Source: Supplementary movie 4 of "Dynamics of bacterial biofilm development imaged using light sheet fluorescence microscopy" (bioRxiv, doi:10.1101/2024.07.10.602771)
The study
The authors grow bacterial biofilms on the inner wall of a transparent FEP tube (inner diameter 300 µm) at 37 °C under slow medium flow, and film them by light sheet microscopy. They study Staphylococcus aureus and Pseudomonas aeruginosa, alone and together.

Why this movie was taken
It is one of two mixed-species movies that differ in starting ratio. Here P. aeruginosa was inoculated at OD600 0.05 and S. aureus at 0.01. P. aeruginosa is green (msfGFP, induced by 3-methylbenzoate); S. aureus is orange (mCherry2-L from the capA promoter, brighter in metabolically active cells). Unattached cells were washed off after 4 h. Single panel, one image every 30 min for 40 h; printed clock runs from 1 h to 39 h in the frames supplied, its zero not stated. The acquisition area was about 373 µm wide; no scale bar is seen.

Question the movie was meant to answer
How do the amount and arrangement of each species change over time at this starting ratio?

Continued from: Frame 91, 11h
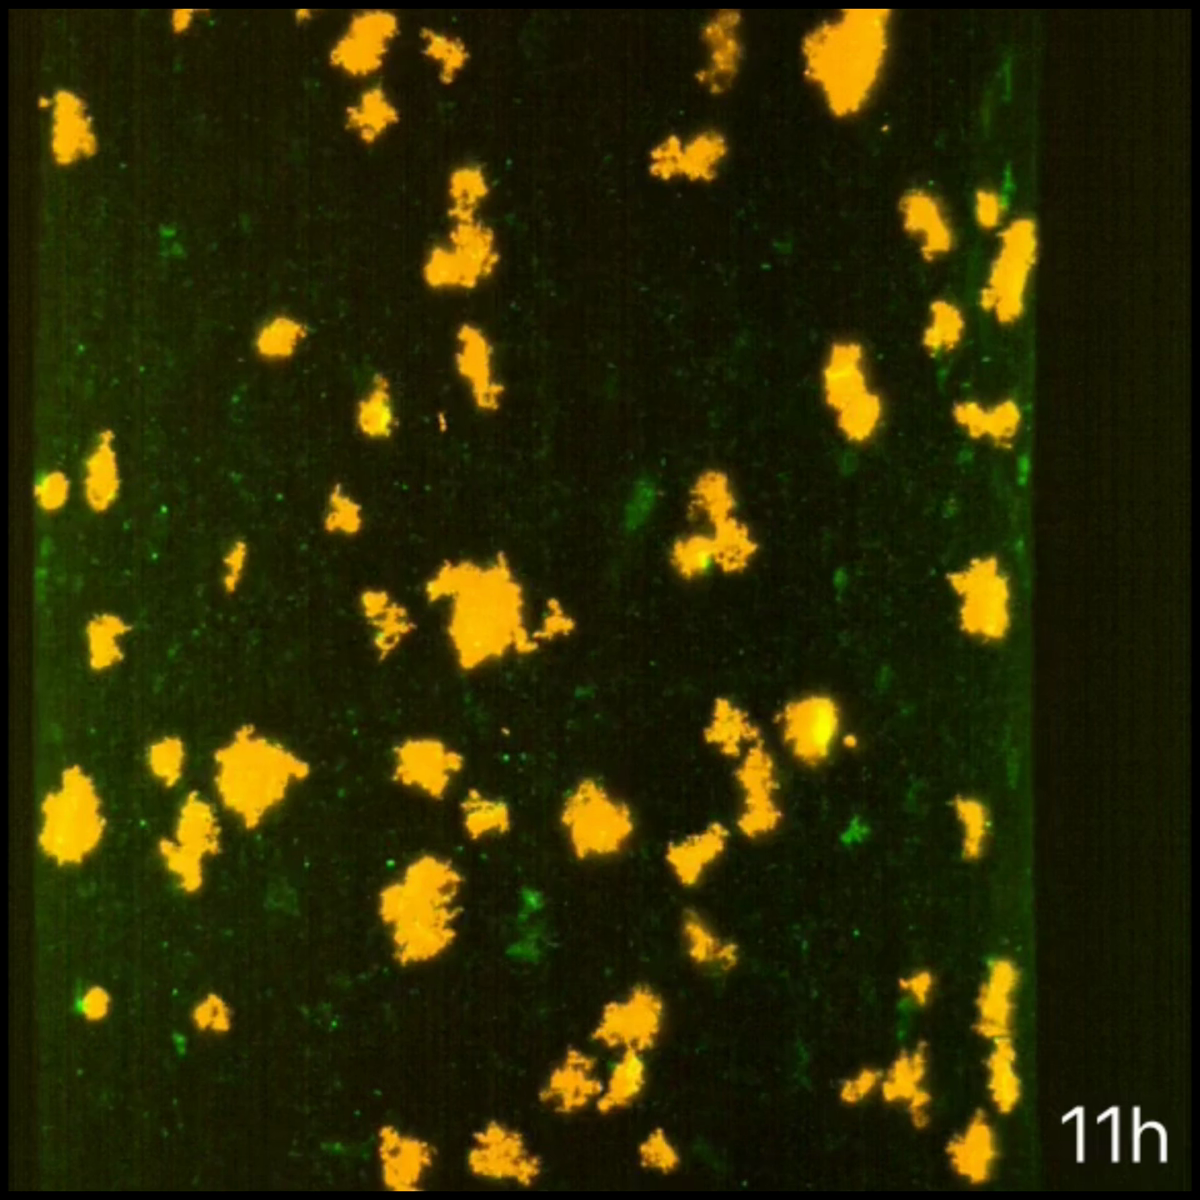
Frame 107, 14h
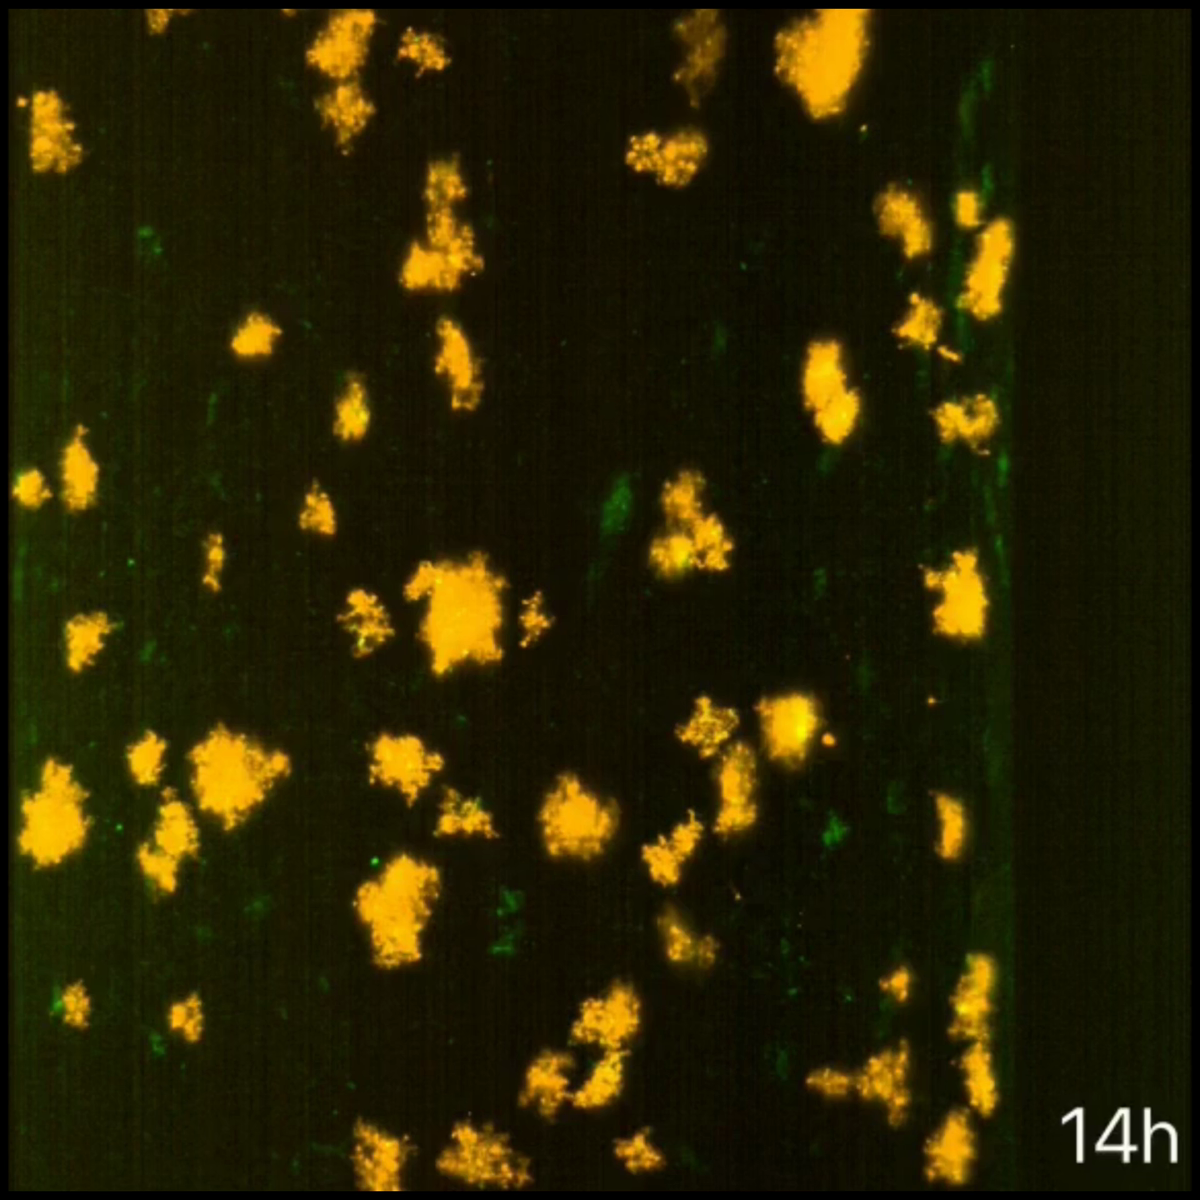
S. aureus has almost stopped spreading along the wall, gaining only about 7% in area since 11 h, and now exchanges small pieces at its margins. Two neighbours near one end of the view meet, and an arm joins another pair near the tube edge. The bridge from the largest central cluster toward its satellite comes and goes, then is lost, leaving the satellite smaller; that near-merger was not stable. Slender fragments also appear beside clusters and some vanish within an hour or so, suggesting weakly held cells are shed or carried by the flow.

The capA reporter peaks at about 12 h and then starts to fall, just as spreading slows. Many clusters turn grainy and soft-edged, the smaller ones most openly. This could mean looser packing, patchier capA activity as some cells slow down, or growth into the lumen and partly out of focus. Slower growth together with a falling reporter suggests that the cocci are becoming less active, though the movie does not say why.

P. aeruginosa's scattered dots fade gradually to almost none, but several larger patches and strands along the tube edge persist at lower brightness. These anchored groups are probably the hardest to wash away; fading dots alone still do not establish cell loss.

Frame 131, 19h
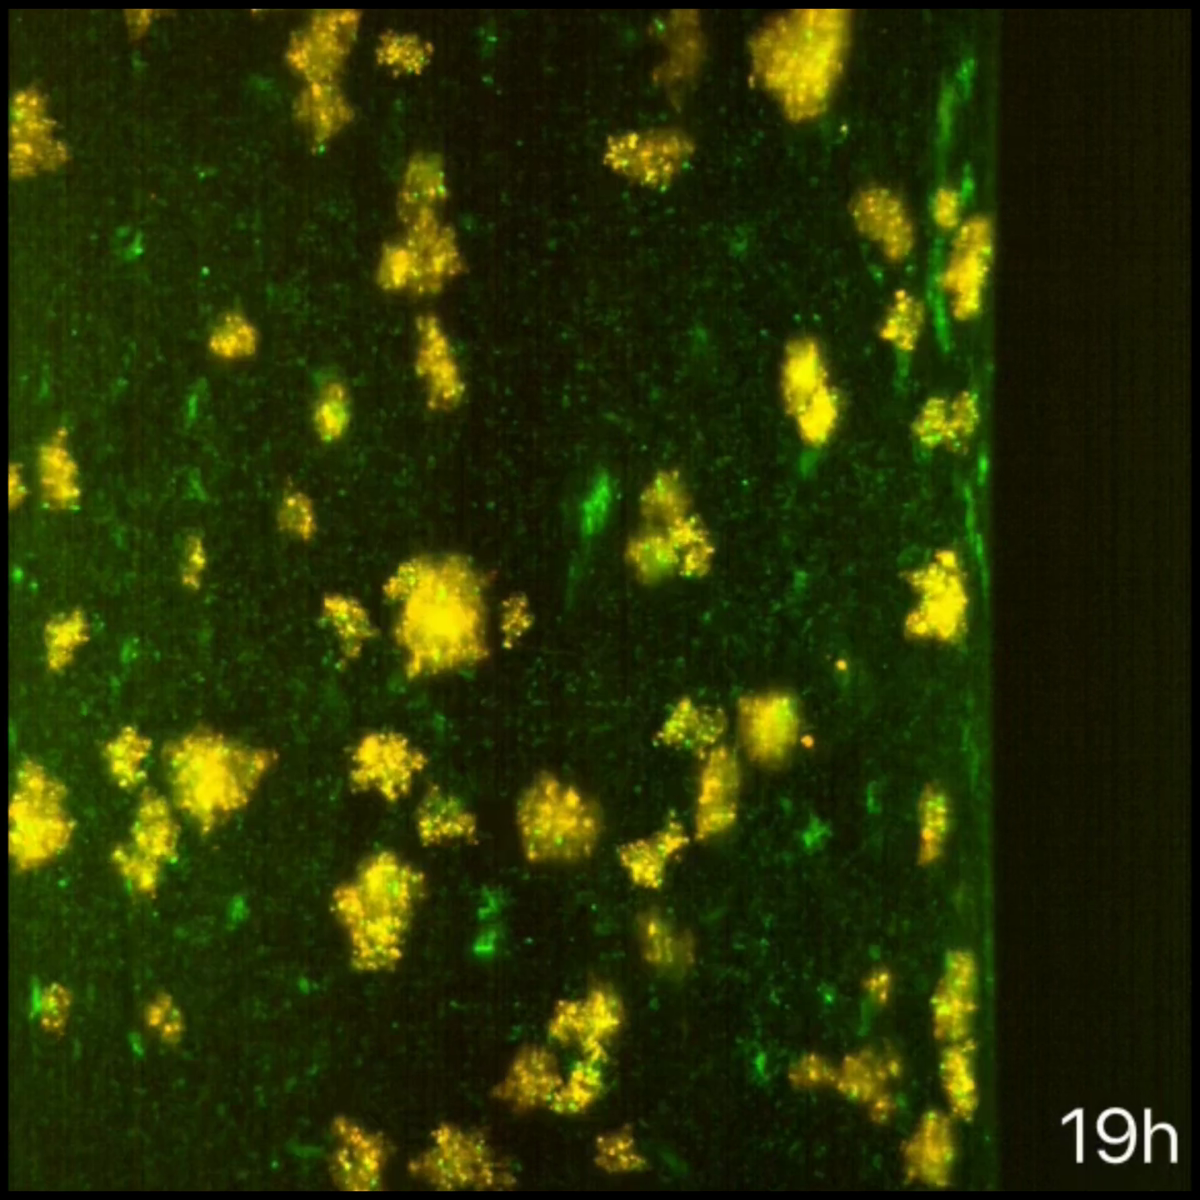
S. aureus is now static in extent while its capA reporter declines. The clusters keep their sites and total area to within a few percent, with only minor changes such as a sliver beside a tube-edge cluster being lost. The mCherry2 signal falls by about a quarter over these five hours and grows patchy, first in small clusters and at margins, while large cores stay brightest. So gradual a course fits changing cells or bleaching better than refocusing. Probably some cocci are becoming less active, perhaps through nutrient limitation or P. aeruginosa products; looser packing could contribute, and large cores may look bright simply because they are thicker.

P. aeruginosa stays faint until about 17 h, fine dots emerge around 18 h, then its signal climbs by roughly half to twofold with each image through 19 h. The same patches and edge strands brighten in place, about fourfold in all, and the main strand and central patch stand where P. aeruginosa already lay at 1 h, so these founding groups never left. A rise across the whole field without new outlines suggests more msfGFP per cell, while the emerging dots leave room for growth or resettling. msfGFP overlap with the clusters increases accordingly, which still does not prove invasion.

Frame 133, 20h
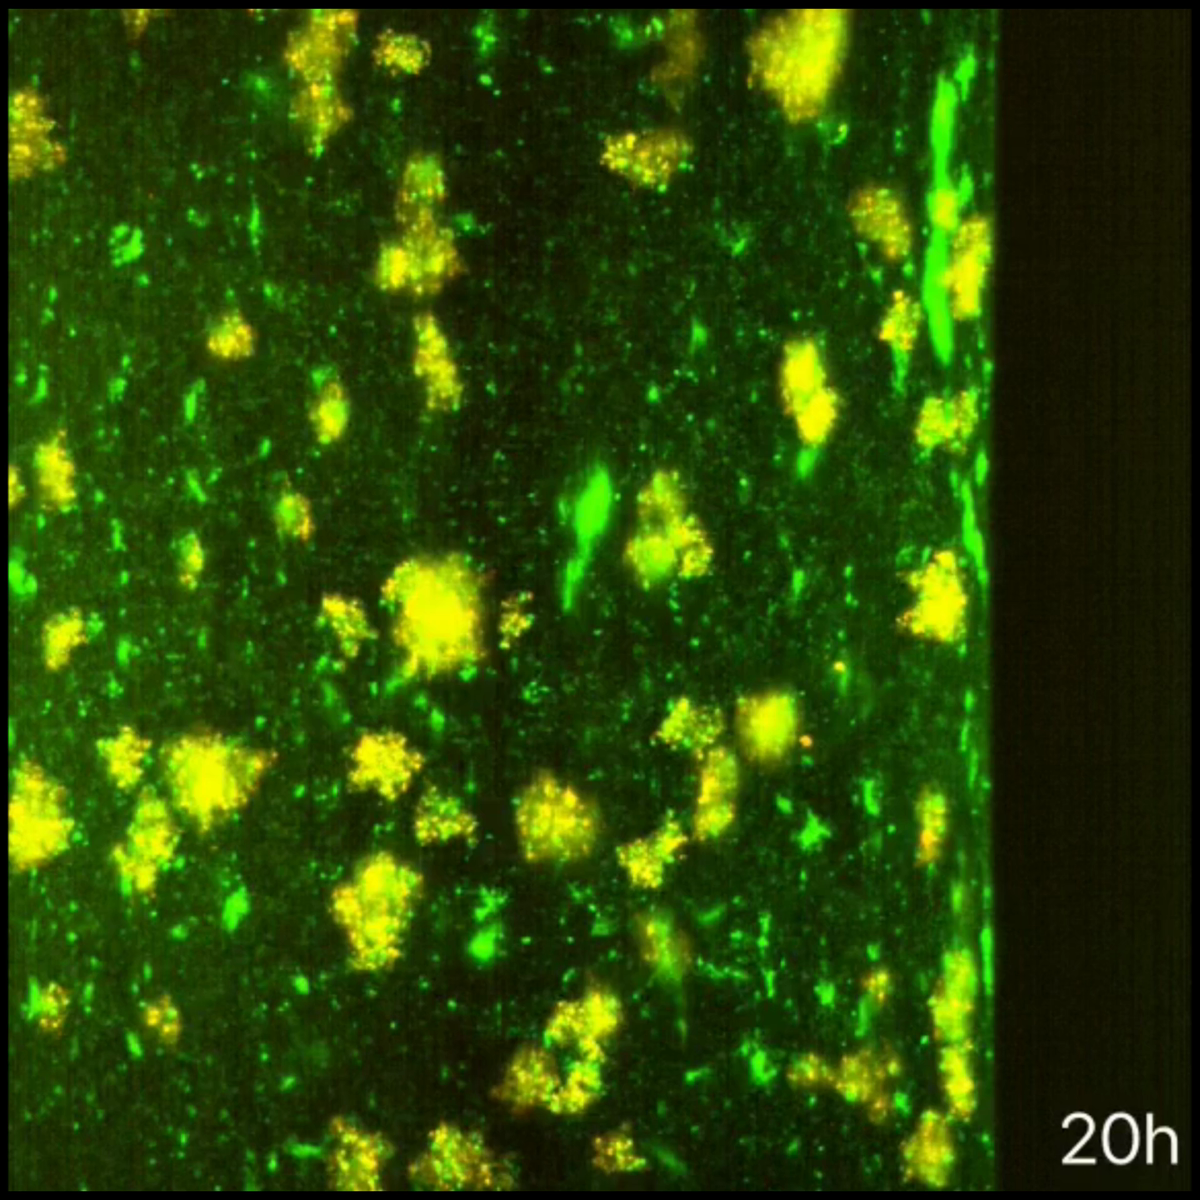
P. aeruginosa continues the climb that began around 18 h, while S. aureus holds still. In one image its signal about doubles over the open wall, in the diffuse background and over the S. aureus clusters alike, and rises a little more, at least 2.4-fold, in the anchored patches. The broken strand beside the tube-edge clusters becomes a thick, nearly continuous band, the central patch gains a clear tapering tail, and many small dots and groups become visible on open wall. So broad a rise, along outlines that were already faintly present, is better explained by more msfGFP per cell, or a change in how strongly it was excited or shown, than by half an hour of growth. The slightly stronger gain in the patches leaves room for division inside them, and resettling could supply some of the new dots. S. aureus mCherry2 does not rise with it, so the change belongs to the msfGFP signal.

Several P. aeruginosa tails extend along the tube axis from the same end of S. aureus clusters, perhaps the sheltered downstream side.

S. aureus clusters keep their sites and outlines. The msfGFP over them follows the field-wide rise, with no visible sign of displacement or renewed spreading.

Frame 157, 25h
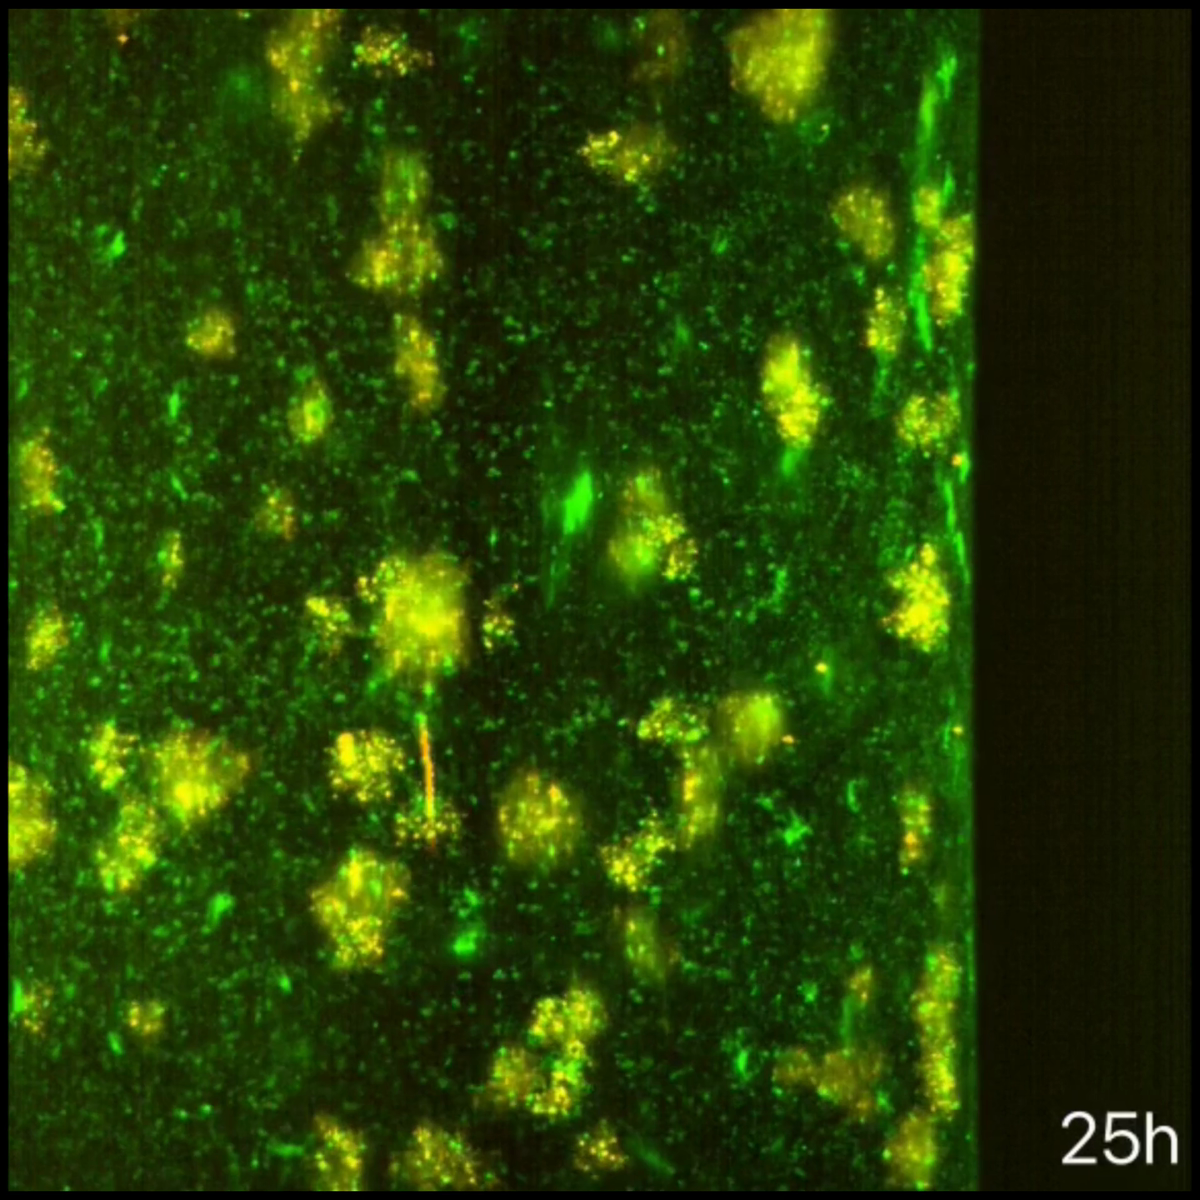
P. aeruginosa has settled into a stable population of anchored patches and single cells. Its signal crests between 20 and 21 h; then the patches and strands lose about a third by 25 h, so that the band beside the tube-edge clusters thins and breaks up and the central patch keeps a bright core but nearly loses its tail. Over the same hours the open wall stays about as bright and its fine dots become more conspicuous. Opposite trends argue against simple rescaling: single cells are probably dividing or arriving on the wall while cells in the patches carry less msfGFP, perhaps because oxygen or inducer reaches them less well. Cells leaving the patches could contribute. The dots now behave as attached cells: about 75–90% of the bright ones are in the same place half an hour later, compared with about 40% in the early carpet.

S. aureus clusters keep their sites and approximate outlines, but their mCherry2 falls by about another quarter and becomes grainier, even in large cores. Declining capA activity or bleaching remains plausible, with no clear loss of clusters. Bright mCherry2 streaks along the tube axis appear in different places between 20 and 25 h and do not persist; they are probably detached S. aureus pieces smeared by flow, hinting at ongoing shedding or arrival from upstream.

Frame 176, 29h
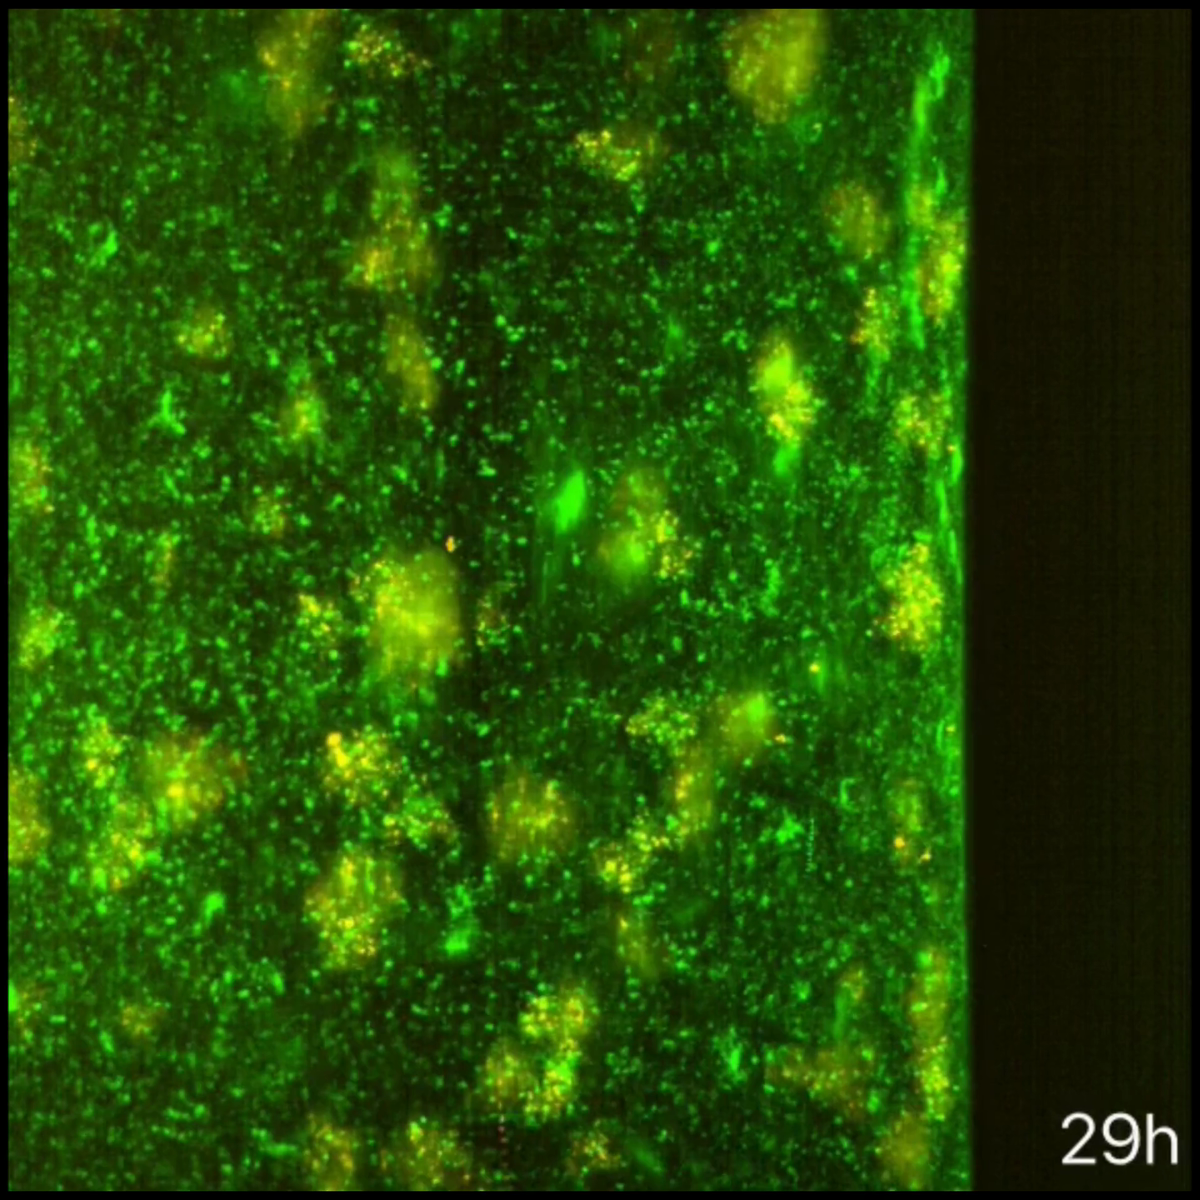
P. aeruginosa is filling the open wall as a dispersed population. Its single-cell dots become denser and brighter steadily from 25 to 29 h, the stronger ones more than doubling in number, while open-wall signal rises by about 60%. The compact central patch and tube-edge strands gain much less and do not spread. About four in five bright dots stay in place between images, so the newcomers add to an attached layer; division on the wall or settling from the flow could supply them. The diffuse glow rises too, so higher msfGFP per cell or out-of-focus cells probably contribute. The patches are not shrinking, so they need not be the source of the new cells.

S. aureus holds its sites but does not expand. Its mCherry2 signal sinks slowly, except for one step at about 27 h when it drops by nearly a quarter across all clusters at once, while P. aeruginosa brightness and sharpness are unchanged. A loss so sudden, uniform and confined to mCherry2 more likely reflects a change in its excitation or display than in the cells, so the dimming across this interval overstates any fall in capA activity. P. aeruginosa dots now crowd around and over the clusters without visibly displacing them. The 25 h streak disappears and brief mCherry2 specks appear elsewhere, consistent with fragments passing in the flow.

